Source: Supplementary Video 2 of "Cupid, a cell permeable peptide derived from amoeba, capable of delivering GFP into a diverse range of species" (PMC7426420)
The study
The authors take a 16-amino-acid sequence, Cupid, from the genome of the amoeba Dictyostelium discoideum, fuse it to GFP, and test on amoebae, mouse, plant and fungal cells whether it can carry GFP into cells. The protein is added denatured and non-fluorescent; GFP fluoresces only when folded.

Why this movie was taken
It is part of the fungal test. Wild-type Phycomyces blakesleeanus, strain NRRL 1555(–), had grown into agar; a 5 mm cube was soaked with 70 µl of 5 µM Cupid-GFP, covered with a coverslip, and imaged live by confocal microscopy about 90 min after treatment. Green is the GFP channel; the fungus itself carries no GFP gene. Single panel; Video 1 is the phase contrast view and Video 3 the overlay. Scale bar 50 µm; axes in µm. Stated imaging interval 8 s; the total length is unclear (the paper gives both 4 min and 1 min 42 s, and neither fits the file's 200 frames at 8 s each). No clock is printed.

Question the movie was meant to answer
Where is green signal seen in the mycelial network, and does it change or move over time?

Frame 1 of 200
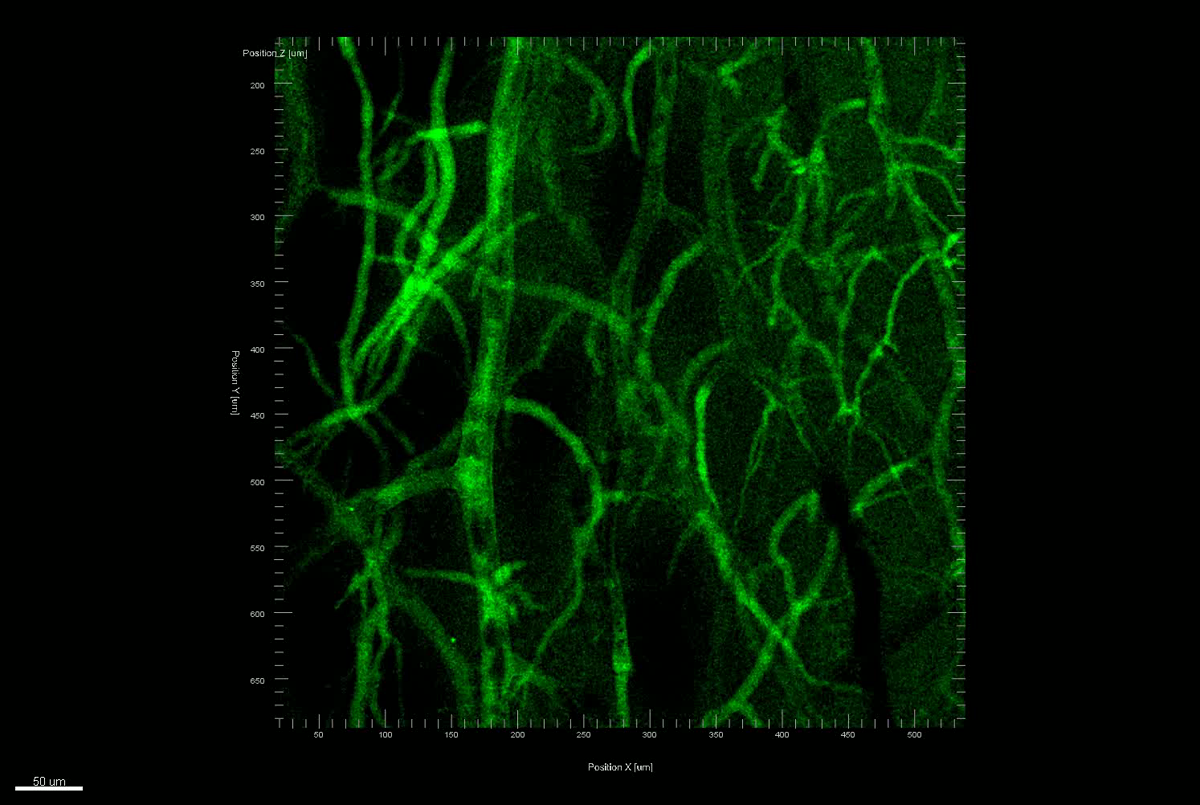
The mycelium of Phycomyces is a branching network of tubular hyphae. In this group, hyphae are largely coenocytic: many nuclei share cytoplasm with few cross-walls, and streaming carries organelles and solutes between wide trunks and fine branches. Each tube is enclosed by a chitin- and chitosan-rich wall over a plasma membrane, so a protein from outside must pass both. The experiment asks whether Cupid can carry GFP across; because the cargo was added denatured, fluorescence also requires it to have refolded somewhere.

About 90 minutes after treatment, trunks roughly 20 µm wide and most thinner branches already fluoresce, so uptake or binding largely precedes the movie. In the central trunk, bright stretches alternate with dark, rounded pockets. The companion phase-contrast view shows what these are: the bright stretches are clear fluid, probably cytosol, and the pockets are dense, granular bodies, probably packed organelles and other inclusions rather than empty-looking vacuoles. Signal filling the fluid between them argues against a purely wall-bound coat. The dark bodies may exclude the protein or simply absorb its light. One wide, granule-packed hypha is darker than the agar beside it, so not every hypha shows signal. The faint haze between hyphae may be protein left in the agar or out-of-focus mycelium. Autofluorescence cannot be excluded without an untreated control.

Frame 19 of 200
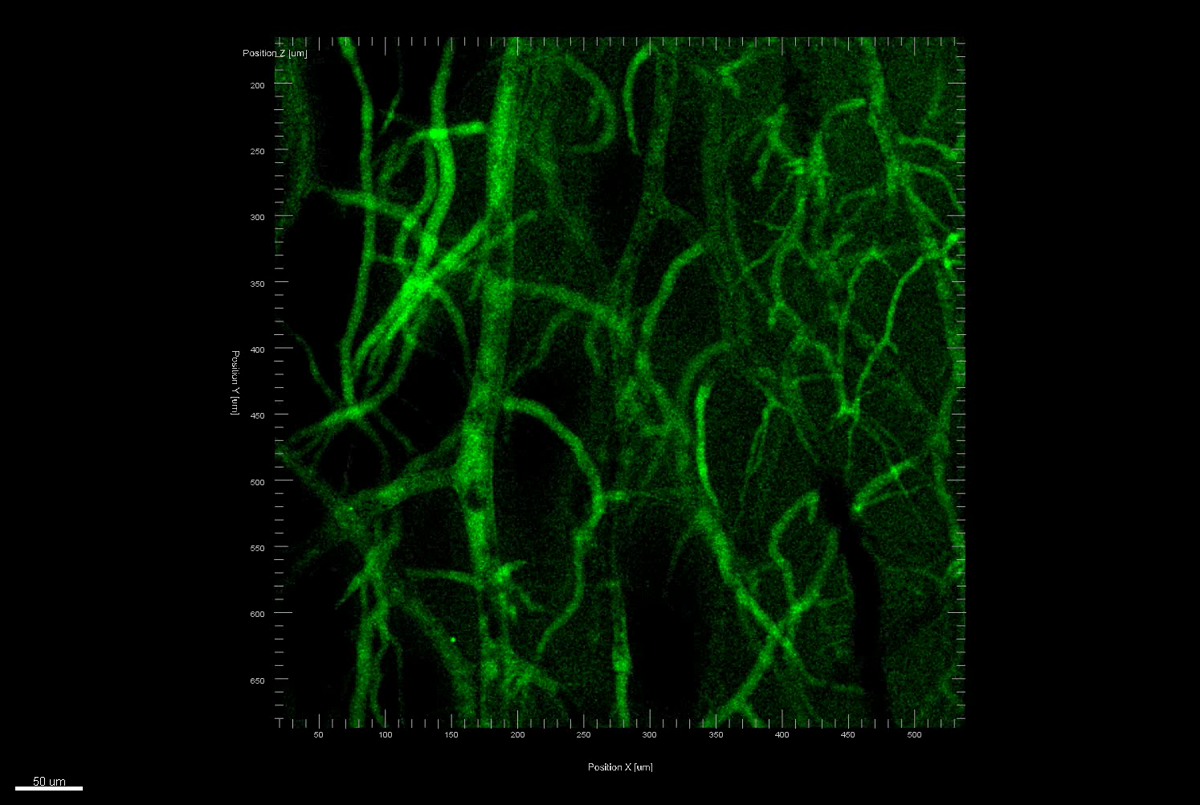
The central trunk is streaming inside a tube that stays in place, carrying clear fluorescent fluid and the dark granular bodies suspended in it from the lower branch cluster toward the arched branch. The bright mass at the trunk's side-branch junction reaches farther up the trunk, with a rounded granular body just below it, and the bright patch beside the lower cluster moves up behind it. A coat fixed to the wall should not redistribute like this, so the case for signal inside the hypha is stronger.

The main stream passes at about 2 µm per frame beside the lower cluster and about 1 µm per frame through the junction. A second traffic runs the other way: small dark granules slip singly through the same trunk toward its lower end at nearly 3 µm per frame. One pressure gradient along one tube would not by itself drive both directions, so motors on the cytoskeleton, or a return current they drive, probably contribute. Elsewhere the hyphae keep their shape and dim slightly, as bleaching would produce, with no network-wide gain in signal.

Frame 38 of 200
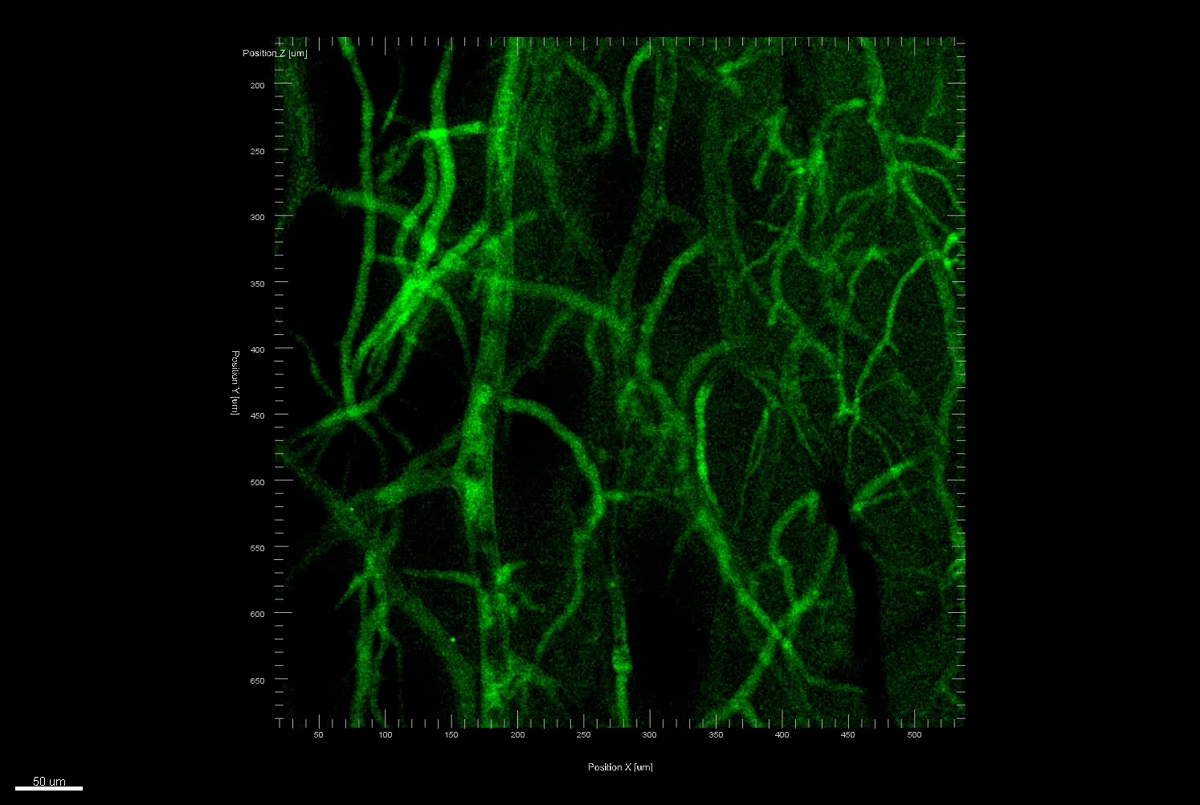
The central trunk keeps carrying its contents away from the lower branch cluster and toward the arched side branch. The bright mass and the dark granular body inside it both advance by about 20 µm, so the leading edge of the clear, fluorescent fluid now reaches the base of the arched branch. Shared travel in small steps through fixed walls fits streaming better than a body swelling in place or a shift of focus, and it supports signal lying inside the hypha.

Below, the lowest part of the trunk has brightened as another clear, fluid-filled segment enters from outside the view. Material there moves about 2 µm per frame, nearly twice the pace at the junction, so the stream slows as it goes through this stretch; the uncertain interval leaves the true speeds open. Small granules still run against the main stream. Neighbouring hyphae and fine branches keep their pattern and dim a little, so this is redistribution of existing fluorescence without evidence of new uptake across the network.

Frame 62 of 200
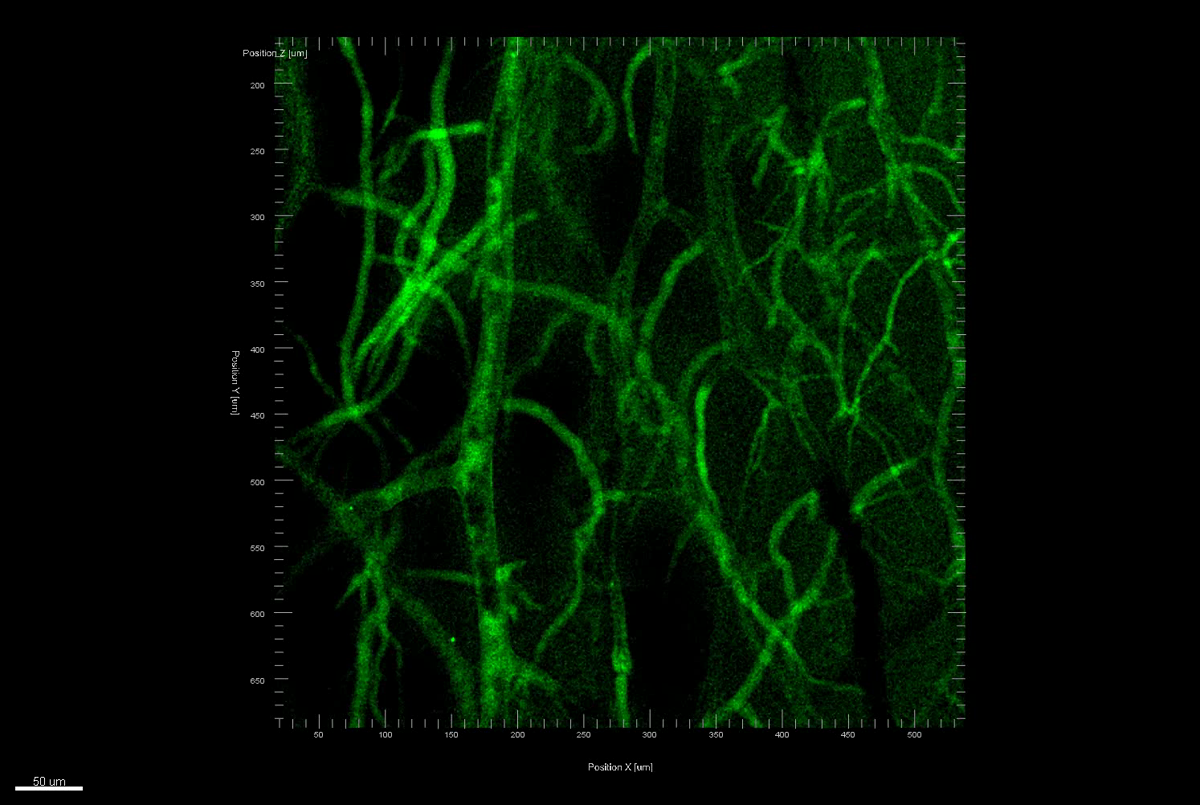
The central trunk keeps streaming the same way, but its segments travel at different paces. The clear, bright fluid that trailed the rounded granular body has moved about 30 µm into the side-branch junction, while the front of the bright mass passes the base of the arched branch and thins out above it. Farther back, a second clear segment rises from the trunk's lower end toward the lower branch cluster by about 50 µm. Between them lies a train of dark granular bodies in thin bright margins.

Because the rear moves at about 2 µm per frame and the junction at little more than 1, the granular bodies between them are being drawn together into a longer, nearly continuous column. The slower stretch probably acts like a bottleneck, though the movie does not show what slows it. Small granules continue to pass the other way, which one pressure gradient would not by itself explain. The arched branch does not brighten, so most of the visible stream seems to stay in the trunk. Other hyphae only dim, again pointing to transport of fluorescence already inside rather than new entry.

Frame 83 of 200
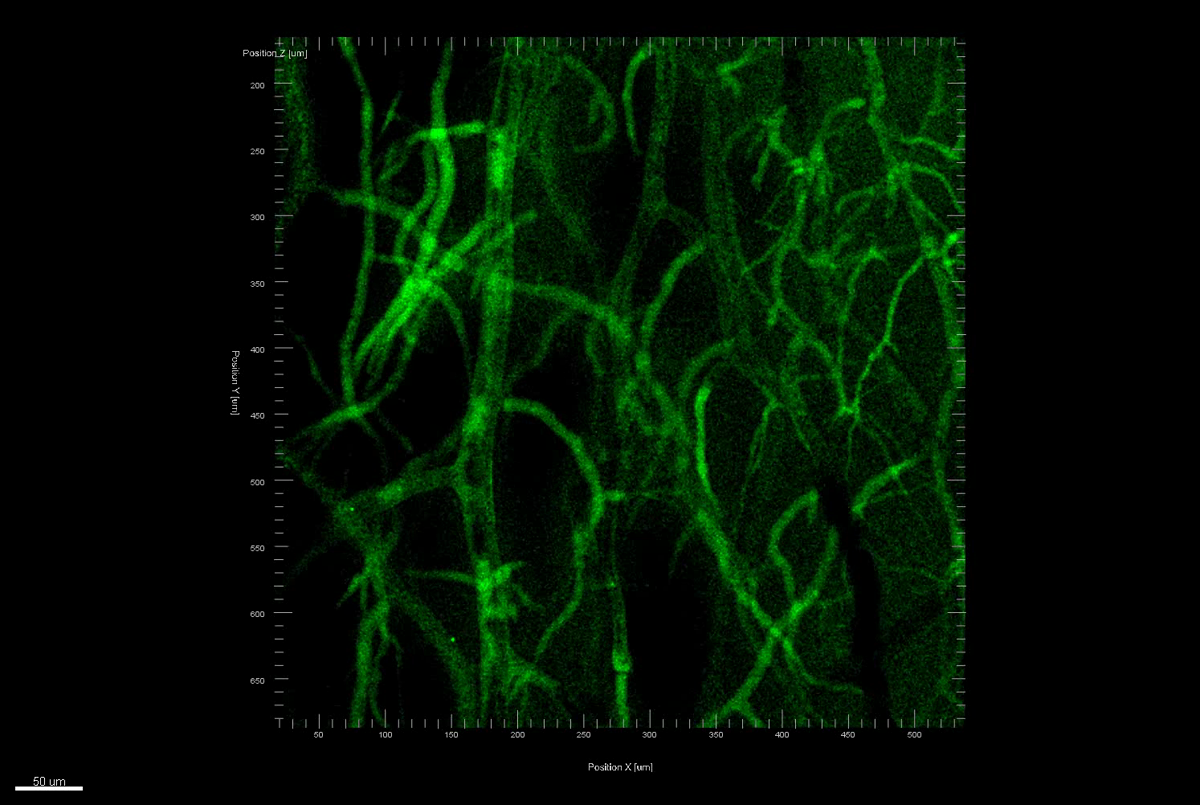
The central trunk streams the same way along more than 400 µm, but not as one rigid column. The clear, bright segment near its lower end advances about 40 µm and contents high up the trunk move nearly as far, while those passing through the side-branch junction go about 30 µm. The pace depends mainly on place, close to 2 µm per frame in the lower and upper trunk and about 1.3 at the junction, and has changed little since earlier in the movie. Spacing between masses therefore shrinks as they run into the slow stretch.

The lower bright mass proves to be a finite plug of clear fluid: its front reaches the lower branch cluster, and granular bodies now occupy the trunk behind it. More granular bodies fill the junction as its bright fluid moves on. The trunk lights up where it passes the cluster, but the short side branches do not gain signal beyond it, so there is no sign that fluid enters them. Small granules still run against the stream, so simple pressure-driven flow is not a full account. The arched branch and neighbouring hyphae continue to dim slowly, without network-wide uptake.

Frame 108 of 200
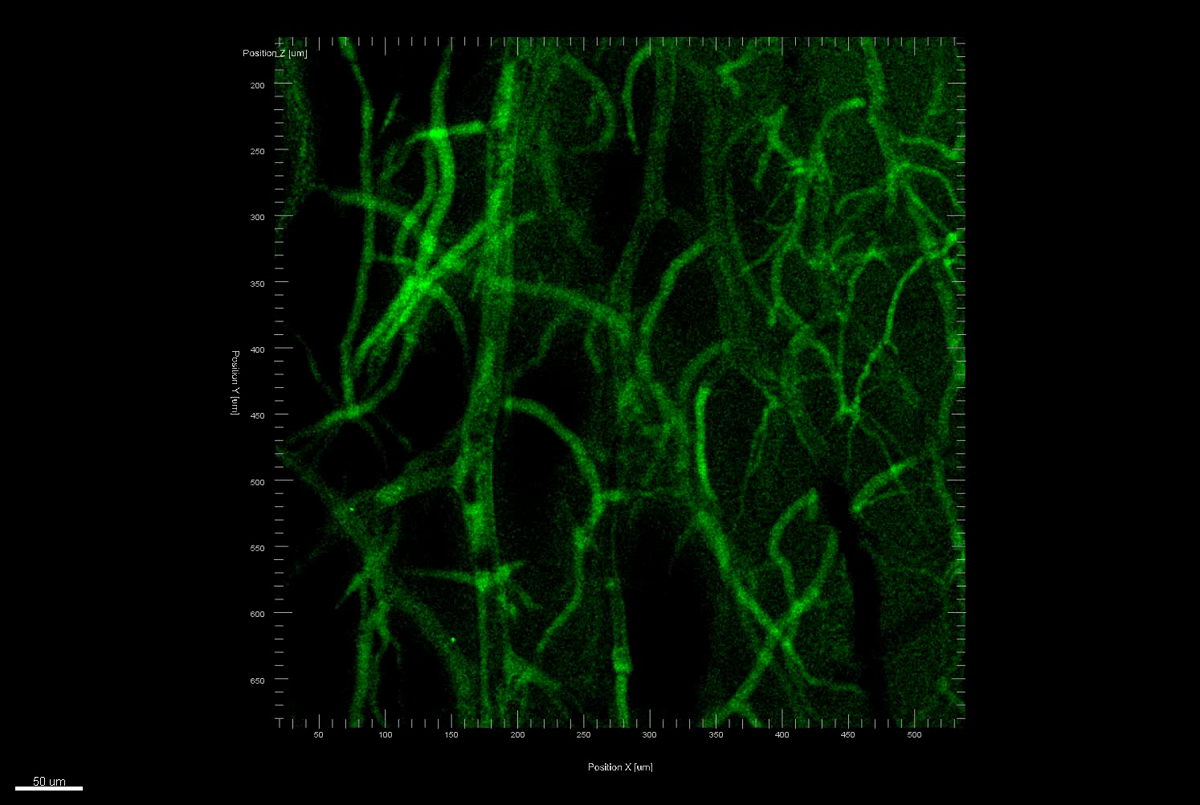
The central trunk keeps streaming in one main direction, and the body of the clear plug has now passed the lower branch cluster, leaving only a small trailing pocket beside it. The plug advances about 40-50 µm with granular bodies ahead of it, and behind it the trunk has a dark core and thin bright margins. That core is a long granular body, with fluorescent fluid confined to the space between it and the wall. As the interior dims while its tube stays put, most of the signal must travel with the fluid. The dark core need not lack Cupid-GFP, since dense contents could absorb its light, and autofluorescent fluid would stream too.

High up the trunk, the bright front moves on by at least 45 µm to the edge of the view, while small dark granules pass it going the other way. In animals, plants and fungi alike such two-way traffic usually involves motors; in an oomycete's hyphae, nuclei either drift with the cytoplasm or move actively along microtubules (PMC6775453). The lower cluster's side branches show no response to the plug's departure beyond the general slow dimming that they share with neighbouring hyphae.

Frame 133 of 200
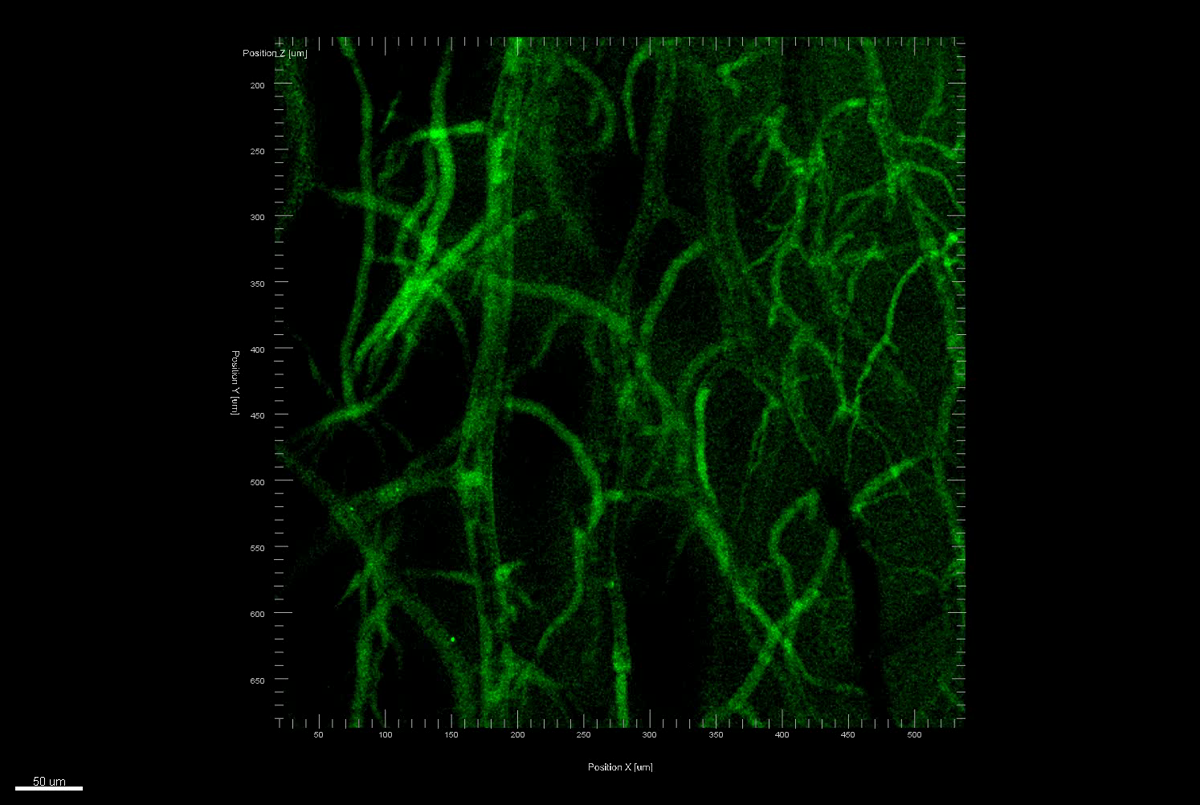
The central trunk is still streaming the same way; the clear plug slows because it enters the side-branch junction, where contents have moved at about 1 µm per frame all along. It advances about 25-30 µm. Its signal has become a short, compact band at the branch mouth because the granular body behind it, arriving from the faster lower trunk, has closed on the one ahead, halving the gap of clear fluid to roughly 10 µm. The joining branch shows no gain along its length, so little of the fluid appears to have been diverted into it; part of it has probably slipped past along the margins.

Behind the plug, one long granular body now fills the core of the trunk past the lower branch cluster, while the trunk's lower end brightens again as more clear fluid arrives. High up, granular bodies also pass through the trunk. Alternating clear and granule-packed segments suggest a recurring supply rather than one travelling pulse. Neighbouring hyphae keep dimming slowly, so redistribution in the trunk still explains the change without new uptake.

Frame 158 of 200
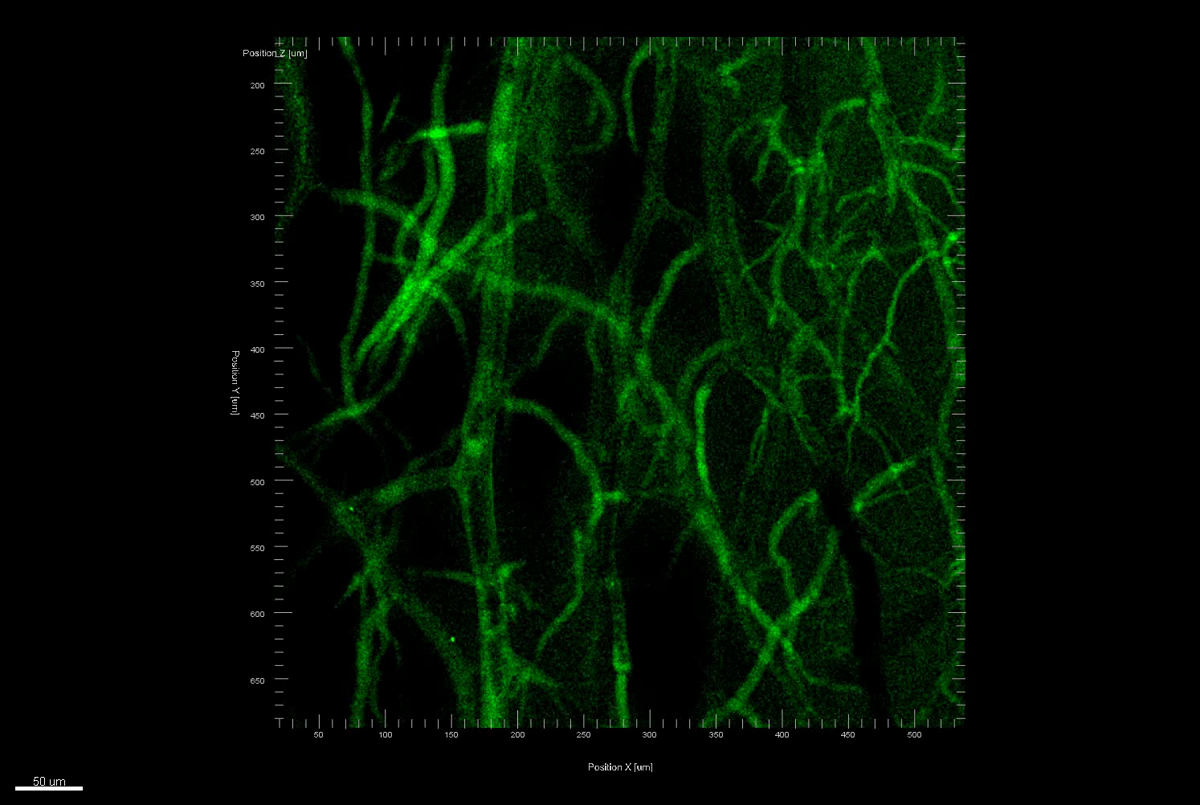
The central trunk continues to stream the same way, carrying the compact band of clear, fluorescent fluid out of the side-branch junction. The band advances about 25 µm, near 1 µm per frame, and keeps its length while dimming somewhat. It is probably a pocket of fluid held between two granular bodies that travel with it at the same pace. The joining branch gains no signal, so most of the flow still appears to follow the trunk.

Behind the band, the long granular body now fills the junction, leaving fluorescence only as thin margins against the wall. At the trunk's lower end, which still moves at about 2 µm per frame, clear fluid strengthens and extends toward the lower branch cluster, so another bright segment is arriving. High up, broad bright fluid again occupies a stretch where granular bodies had been passing. The central trunk is not alone: a thick hypha well to one side creeps its faintly patterned contents in the same direction at only about 0.3 µm per frame. Neighbouring hyphae continue to lose signal slowly, giving no evidence of new uptake.

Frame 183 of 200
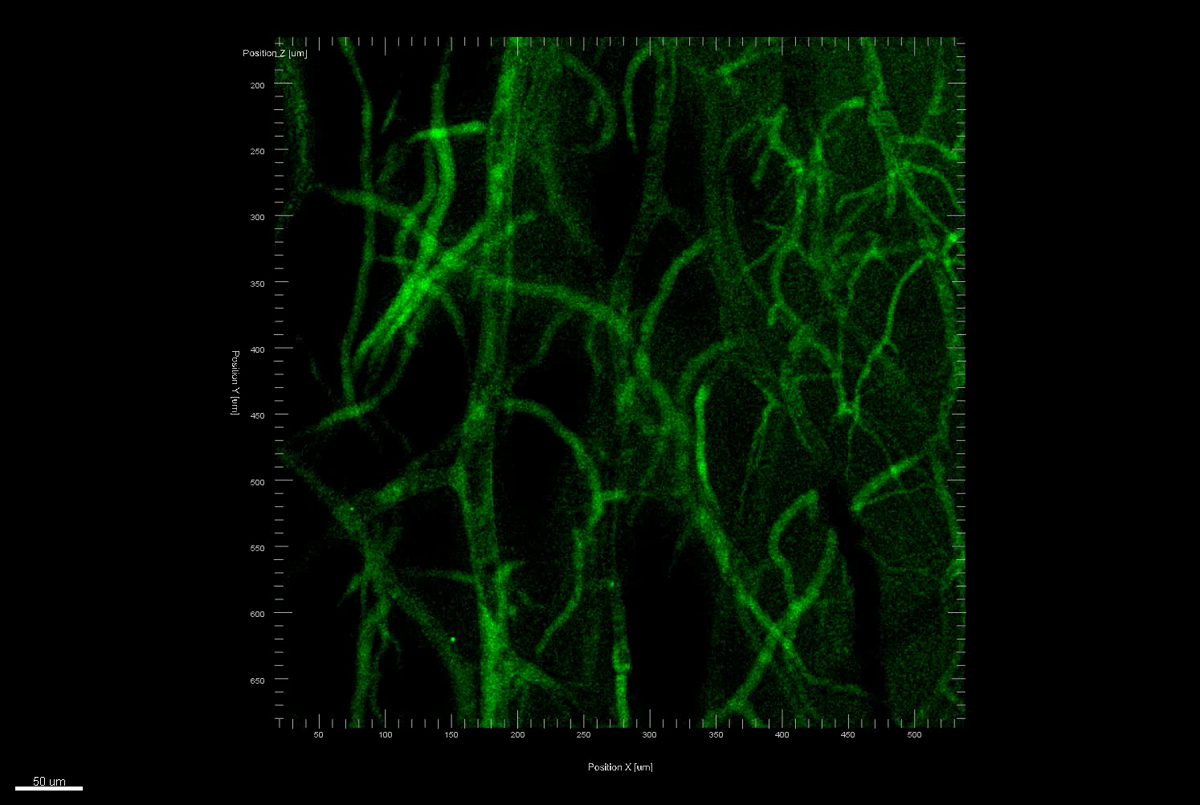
The central trunk keeps streaming in the same direction without a pause, and its compact band of clear fluid reaches the base of the arched branch. It moves about 25 µm, still near 1 µm per frame, which would be anything from 0.1 to 2 µm per second under the conflicting timings. The band dims and its edges soften, in part with the gradual dimming of the whole network and perhaps because its fluid mixes along the margins. The arched branch does not brighten, so there is no visible sign of diversion into it.

Farther back, the next clear segment pushes its front about 55 µm to the edge of the lower branch cluster, twice the distance covered by the band ahead. The long granular body between them is thick at the junction but tapers toward its rear, which is why the trunk looks less sharply dark-cored there. High up, bright fluid shifts toward the edge of the view and elongated granular bodies follow it. This repeated alternation supports a sustained, heterogeneous flow, with small granules still moving against it. Other hyphae show no lasting gain, so the movie still gives transport of existing signal, not new uptake.

